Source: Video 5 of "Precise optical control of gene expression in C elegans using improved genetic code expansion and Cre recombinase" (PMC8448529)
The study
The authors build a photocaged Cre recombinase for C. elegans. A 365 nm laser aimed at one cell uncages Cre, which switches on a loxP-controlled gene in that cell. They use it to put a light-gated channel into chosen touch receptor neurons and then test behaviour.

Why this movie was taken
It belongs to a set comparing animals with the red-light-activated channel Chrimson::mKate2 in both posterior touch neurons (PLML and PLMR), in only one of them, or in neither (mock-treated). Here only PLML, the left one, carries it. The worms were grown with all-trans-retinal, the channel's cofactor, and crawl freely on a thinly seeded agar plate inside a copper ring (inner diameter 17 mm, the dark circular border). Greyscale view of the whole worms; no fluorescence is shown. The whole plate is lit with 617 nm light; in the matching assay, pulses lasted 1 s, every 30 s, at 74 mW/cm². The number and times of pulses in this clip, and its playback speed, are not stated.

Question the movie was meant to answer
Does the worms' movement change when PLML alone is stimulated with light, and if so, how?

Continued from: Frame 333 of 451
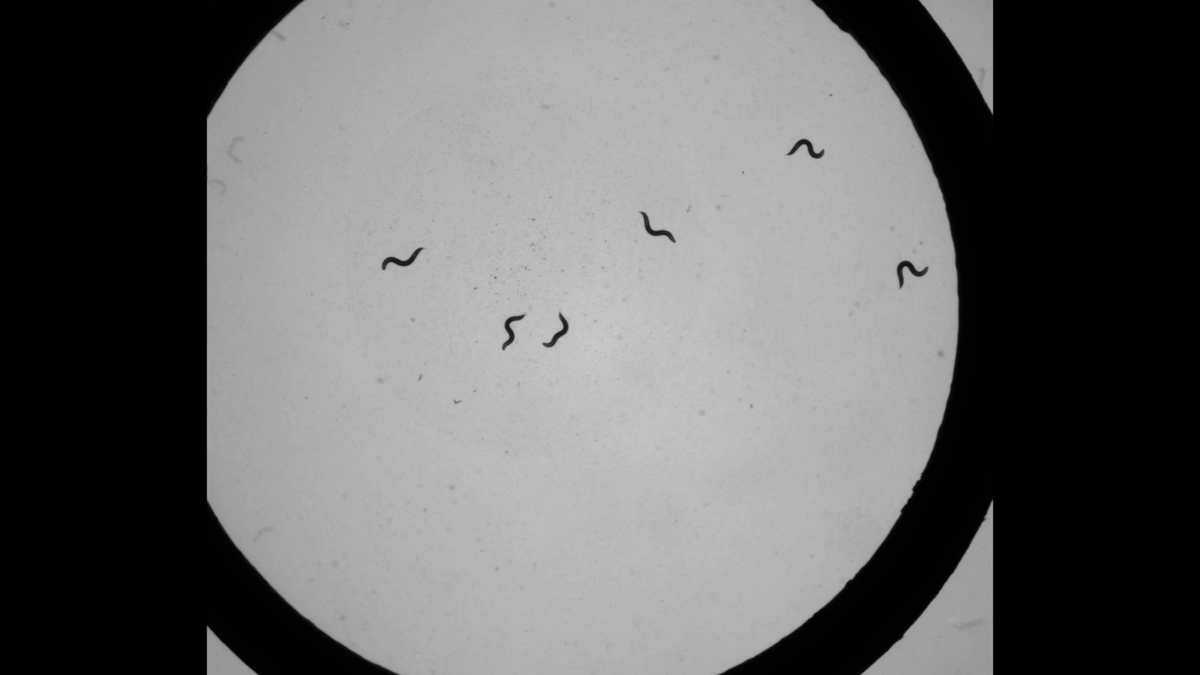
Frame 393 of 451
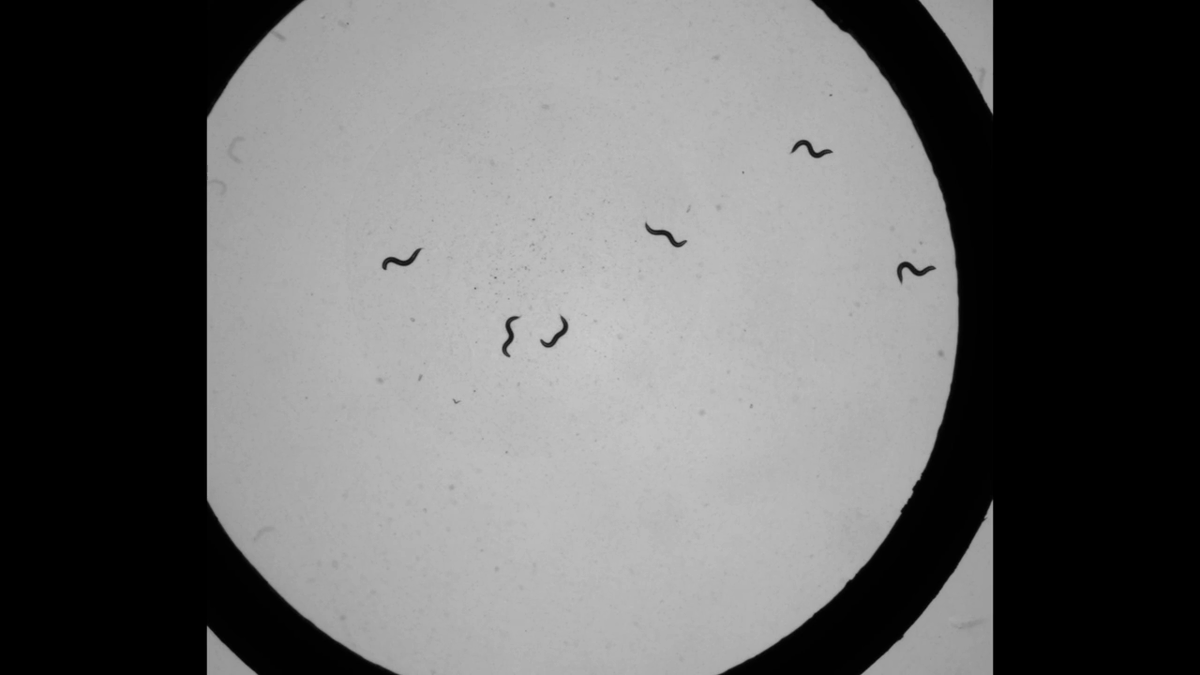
The worms are now crawling slowly at individual paces, with little sign left of the shared push that followed PLML stimulation. The middle worm, which held its run longest, covers only about a fifth to a quarter of a body length, roughly half its previous pace. Its rear still follows the old curves and its leading tip bends to the other side late on, so the forward wave is intact and AVB drive has probably just weakened.

The left animal of the close pair, which had only crept before, advances by roughly 15% of a body length. The two near the ring move about as far, extending and re-bending their leading ends. Its partner shifts slightly, and the left-hand worm barely moves.

One worm slowing while another picks up, about 5-7 s after the label vanished at the countdown's pace, suggests that each animal's own locomotor state now sets its speed. No reversal or new "LED ON" label appears, so nothing indicates a second pulse.

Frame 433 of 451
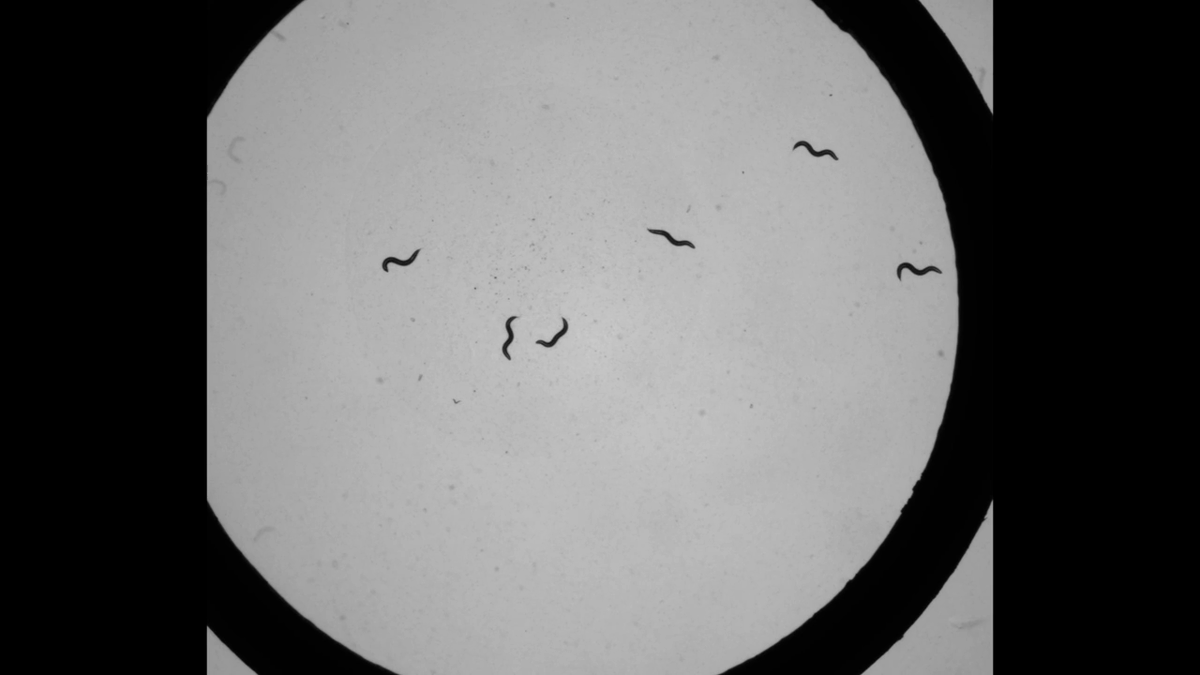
The worms are still crawling forward slowly at their own paces, with no new shared response, as expected if AVB drive is now set within each animal and not by PLML. The middle worm advances its leading end by about 15% of a body length. The two near the ring extend theirs by about 10%, while their rears follow less. In all three the body bends become slightly shallower, probably just a phase of the crawling wave in which the front extends before a new bend forms. The close pair push their leading tips out a little, and the left-hand worm creeps.

This interval runs to about 8 s after the label vanished at the countdown's pace. The three ring-side worms still exceed the few percent of a body length seen just before the pulse. I cannot tell whether this is a lingering effect or spontaneous roaming, so they have not clearly returned to baseline. None reverses, and no second pulse is marked.

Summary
PLML is a tail touch neuron that excites the forward-command circuit. Chrimson replaces touch with 617 nm light; PLML should then drive PVC, AVB and the B-type motor neurons, whose output sends bending waves down the body. Those neural steps are known from other work; this movie shows only the resulting movement.

Before the pulse (frames 1-152), five of six worms crept slowly. The worm closest to the ring backed up from about frame 80 and curled its head, stopping as the light came on. The light itself can be dated: the copper ring glows faintly from frame 153 to 184, about 1.1 s at the countdown's pace, so it slightly outlasts the "RED LED ON" label. From frames 161-169, five worms ran forward along their own tracks, on different headings. The second worm of the close pair instead backed about 12% of a body length between frames 153 and 177, then joined the forward run at 181. From 158 to 180, the left animal of the pair advanced about a quarter of a body length, more than in all the preceding frames.

Most runs slowed from about frame 201, half a second after the light. The middle worm kept travelling, still briskly at frames 277-333, and slowed by 393. By frame 433 the worms moved at individual paces.

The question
Movement does change with the light: five worms accelerate forward during the pulse, and the sixth does so at its very end. The typical step along the track rises about six-fold during the pulse, from about 0.5% to 2.7% of a body length per worm image; one of those six was backing for most of it. Frames 158, 169 and 180 show this best, compared with the slow creep between frames 1 and 158; frames 221-433 show the decay and the longer run of the middle worm. The earliest forward run starts 0.13-0.4 s after the light, the upper worm's 0.4-0.7 s after it; the four-frame refresh of the worm images prevents finer timing.

The companion movies support a PLML effect. In the mock-treated movie, none of five worms tracked clearly speeds up during its pulse, which argues against a reaction to light or heat. With both PLM neurons, all five worms speed up, and their steps are larger (about 4-6% per image), so one neuron seems to give a weaker and less uniform response than two. With PLMR alone, four of five worms speed up to about 4-5%. Elsewhere, light on the tails of worms with Chrimson in the touch neurons increased forward sprints (PMC8827482). This suggests that PLML alone is enough to engage the forward circuit. With five or six animals and one pulse per movie, the ranking between PLML, PLMR and both is only a hint.

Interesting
1. The second worm of the close pair slides back tail-first from about light onset, then turns into a forward run just before the light ends. The backing starts within about 0.1 s of the light or before it, so it is probably spontaneous, and PLML drive may have cut it short. The movement is clear, its cause is not; repeated pulses timed to fall during spontaneous reversals would test whether PLML alone can end one.

2. The middle worm runs for seconds after the light is off, while the left-hand worm soon nearly stops. Each animal's command-circuit state, or its Chrimson level, may set run length. The difference is clear, its cause is not. Imaging AVB calcium and mKate2 brightness in the same worms would separate these.

3. One-sided stimulation produces no obvious shared turn. *C. elegans* crawls on its side and bends dorsoventrally, so PLML input may set speed without steering. Confidence is moderate to low; measuring head-bend bias in PLML-only and PLMR-only animals would test it.

